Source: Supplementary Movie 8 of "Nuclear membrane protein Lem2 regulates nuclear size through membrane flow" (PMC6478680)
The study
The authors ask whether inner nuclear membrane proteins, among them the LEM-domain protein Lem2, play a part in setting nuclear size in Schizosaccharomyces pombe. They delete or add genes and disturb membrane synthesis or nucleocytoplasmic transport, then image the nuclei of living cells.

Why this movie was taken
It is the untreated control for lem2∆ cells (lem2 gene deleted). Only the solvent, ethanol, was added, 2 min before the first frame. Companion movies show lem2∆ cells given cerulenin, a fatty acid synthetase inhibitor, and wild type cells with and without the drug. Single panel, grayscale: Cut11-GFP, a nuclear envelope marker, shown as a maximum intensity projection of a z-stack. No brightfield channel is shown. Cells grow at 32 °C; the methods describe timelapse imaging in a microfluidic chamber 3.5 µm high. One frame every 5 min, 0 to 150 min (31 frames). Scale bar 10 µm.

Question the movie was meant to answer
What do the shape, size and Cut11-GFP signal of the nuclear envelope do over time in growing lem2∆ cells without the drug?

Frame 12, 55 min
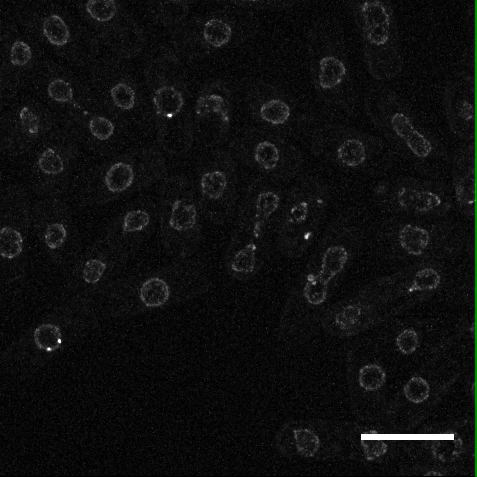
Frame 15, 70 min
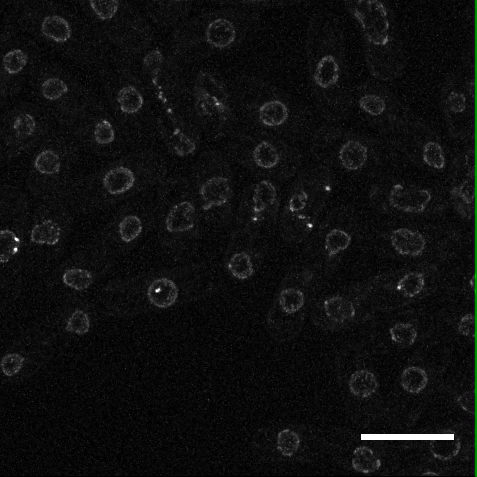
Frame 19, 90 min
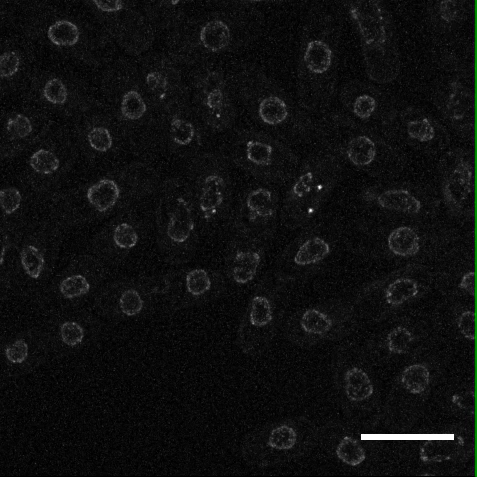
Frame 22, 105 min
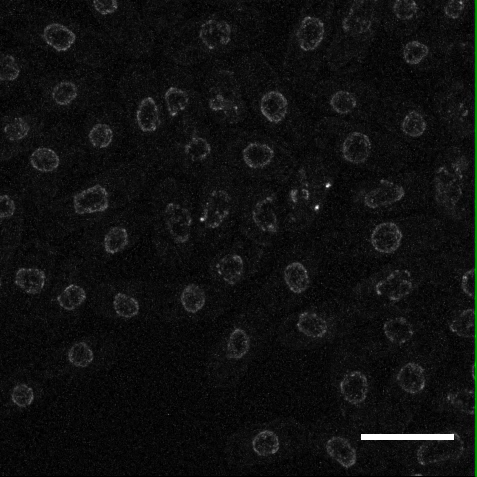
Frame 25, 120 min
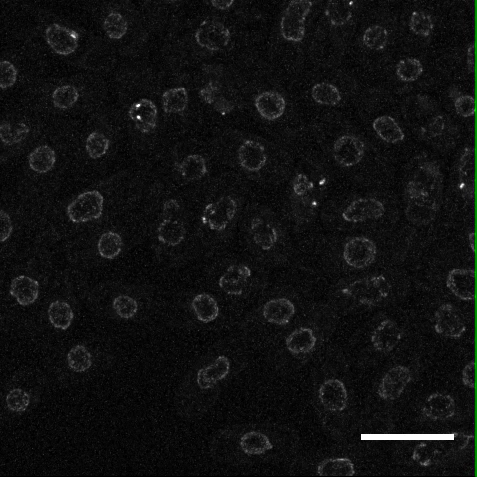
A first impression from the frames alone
Daughters that keep a bridge tail are the ones whose envelopes later fail, while their sisters recover. Seen: after the delayed mitosis the upper daughter carries Cut11 specks on its bridge side until about 75 to 80 min. At 90 min its rim is ragged on about that same side, a flat Cut11-rich edge forms there at 95 min, and by 130 min only faint patches remain. Its sister stays irregular but mostly closed. In the other pair the daughter with a pointed tail at 55 min grows a side lobe with gaps, stretches to about 5.5 µm and breaks into patches, while its initially blurred, granular sister becomes a smooth oval by about 95 min. Known from other work: Lem2 recruits the ESCRT-III adaptor Cmp7 and helps seal the envelope where the mitotic bridge is remodelled. Inference: without Lem2 the bridge scar may close provisionally and become the weak point 30 to 50 min later. Two pairs are few, and nuclei may rotate between the tail and the gap.

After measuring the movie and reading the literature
Leftover bridge tails do not single out failing nuclei
In one movie of yeast lacking Lem2, 5 of 19 followed daughter nuclei lost large parts of their Cut11-marked rim, but only 2 of the 5 daughters that kept a division tail were among them, and in only 1 of 5 such pairs did the tailed daughter fail while its sister recovered.

What could not be tested comes first. There is no import, membrane or pole marker, no cmp7 mutant, and pairs were scored by eye in one movie only. Cause and mechanism are therefore untested.

When a fission yeast nucleus divides, its daughters stay joined by a thin bridge that must be severed and sealed. Lem2 helps recruit the sealing machinery, so it is reasonable to ask whether, without Lem2, the daughter that keeps a bridge remnant later breaks.

Two described failures are real. The upper daughter of the central delayed mitosis keeps bridge-side specks until about 80 min, becomes ragged at 90 min and has almost no rim by 135-145 min. The tailed daughter on the right stays broken while its sister becomes smooth. Their gaps reach 29-77% and 27-47% of the rim; wild-type nuclei exceed 25% in 0.7% of observations.

The rule built on them does not hold. I followed 19 daughters: 2 of 5 with a persistent tail fail, and 3 of 14 without one. The difference leans towards the claim but is well within chance. In the five tailed pairs, the tailed daughter alone fails once, both fail once, the sister alone fails once, and neither fails twice. The sister in the central pair, said to recover, has 18-39% gaps from 95 min.

Evidence against my reading should be stated. All five failing daughters divided during the movie. The gaps in the right-hand case lie more on the bridge half than the far side, and the untailed failing nucleus at the right edge opens roughly towards its former sister. Other failing nuclei show no bridge-side bias, and rotation weakens this test. A closed scar without a visible tail remains possible.

Large gaps increase with time in both untreated lem2∆ movies and stay below 1% in both wild-type movies. In Movie 4 one nucleus stays closed for about 265 min after its bridge and then opens. A second failing nucleus there had an early abnormal event, perhaps a failed division. Rough mitoses, crowding or light stress may all contribute.

Cut11 marks pores, and pore density is lower over the nucleolus, so a C-shaped rim need not be a hole. The near-total loss in the first nucleus is harder to explain so.

Fig. 2, Fig. 3 and Supplementary Figs 3 and 4 show no untreated lem2∆ time course. The nearest paper reports random interphase leakage in lem2∆lnp1∆ but none in lem2∆ alone. What is left is rim loss in 5 of 19 lem2∆ daughters, of unknown cause.

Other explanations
1) Bridge scar is the later weak point. For: A_up, B_R; bridge-side gaps in B_R and N54; Lem2-Cmp7 sealing is known. Against: 3 of 5 tailed daughters recover; 3 of 14 untailed fail; A_lo and H_lo gaps not bridge-biased. About 12% as a main cause; a sealed scar without a visible tail is not excluded.
2) An abnormal mitosis damages the whole nucleus, so both daughters suffer. For: A_up and A_lo both fail; H_lo fails and H_up is ragged at first; the Movie 4 nucleus that degrades from about 190 min first became bilobed and compact at 5-25 min, possibly a failed division. Against: B_L recovers; the other Movie 4 nucleus failed hours after its bridge. About 35% as a contributor; overlaps with the preferred reading.
3) Gaps are pore-poor regions (for example over the nucleolus), not holes. For: low pore density there (PMC8967992), stable C of N54. Against: near-total rim loss in A_up. About 40% for C shapes, 15% for A_up.
4) Imaging, confinement or crowding stress. For: gaps increase with time; failing cells cluster. Against: wild-type movies stay clean, but their fields differ in crowding. About 25% as a contributor, under 10% alone.
5) Bleaching, focus or display. Against: neighbours in the same frames keep closed rims. Under 5%.

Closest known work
Nearest: PMC7264229 (opened, passages): lem2∆lnp1∆ nuclei leak repeatedly at random interphase times and rupture; lem2∆ alone had rarely abnormal envelopes (0.3-3.9% range across wild type and single mutants), 1.1% mitotic leakage and no interphase leakage. Same: random-timed envelope trouble. Differs: here lem2∆ alone, Cut11 only. Left as new: at most Cut11 rim loss in 5 of 19 lem2∆ daughters of one movie.
PMC11253665 (opened, passages): lem2∆ bqt4∆ synthetic lethality with rupture; Lem2 recruits ESCRT-III. Differs: double mutant.
PMC8967992 (opened, passages): fewer pores over the nucleolus; Lem2 excludes pores near the SPB. A non-hole explanation of gaps.
PMC12889549 (opened, passages): proteins at mitotic tails in S. japonicus envelope assembly; loss of Cmp7 in S. pombe does not significantly affect compartmentalization. No tail-to-later-failure test in the passages read.
PMC7139201, PMC13169360: abstracts only.

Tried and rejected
Automatic linking fragmented (592 tracks in Movie 8); seeded tracks jumped late (A_up from frame 27, J_R onto A_lo) and were re-anchored or cut in a check. The gap-direction test assumes no rotation and is weak. The Movie 2 wild-type track flagged for gaps showed ordinary rings. Movie 4's flagged lower-right track was a dividing cell with a small daughter. My first draft called N54 and one Movie 4 nucleus undivided; viewing every frame showed N54 is a daughter born in the movie and the Movie 4 nucleus had an early abnormal event, so both arguments were withdrawn. Not done: tail scoring of all Movie 4 and wild-type pairs.

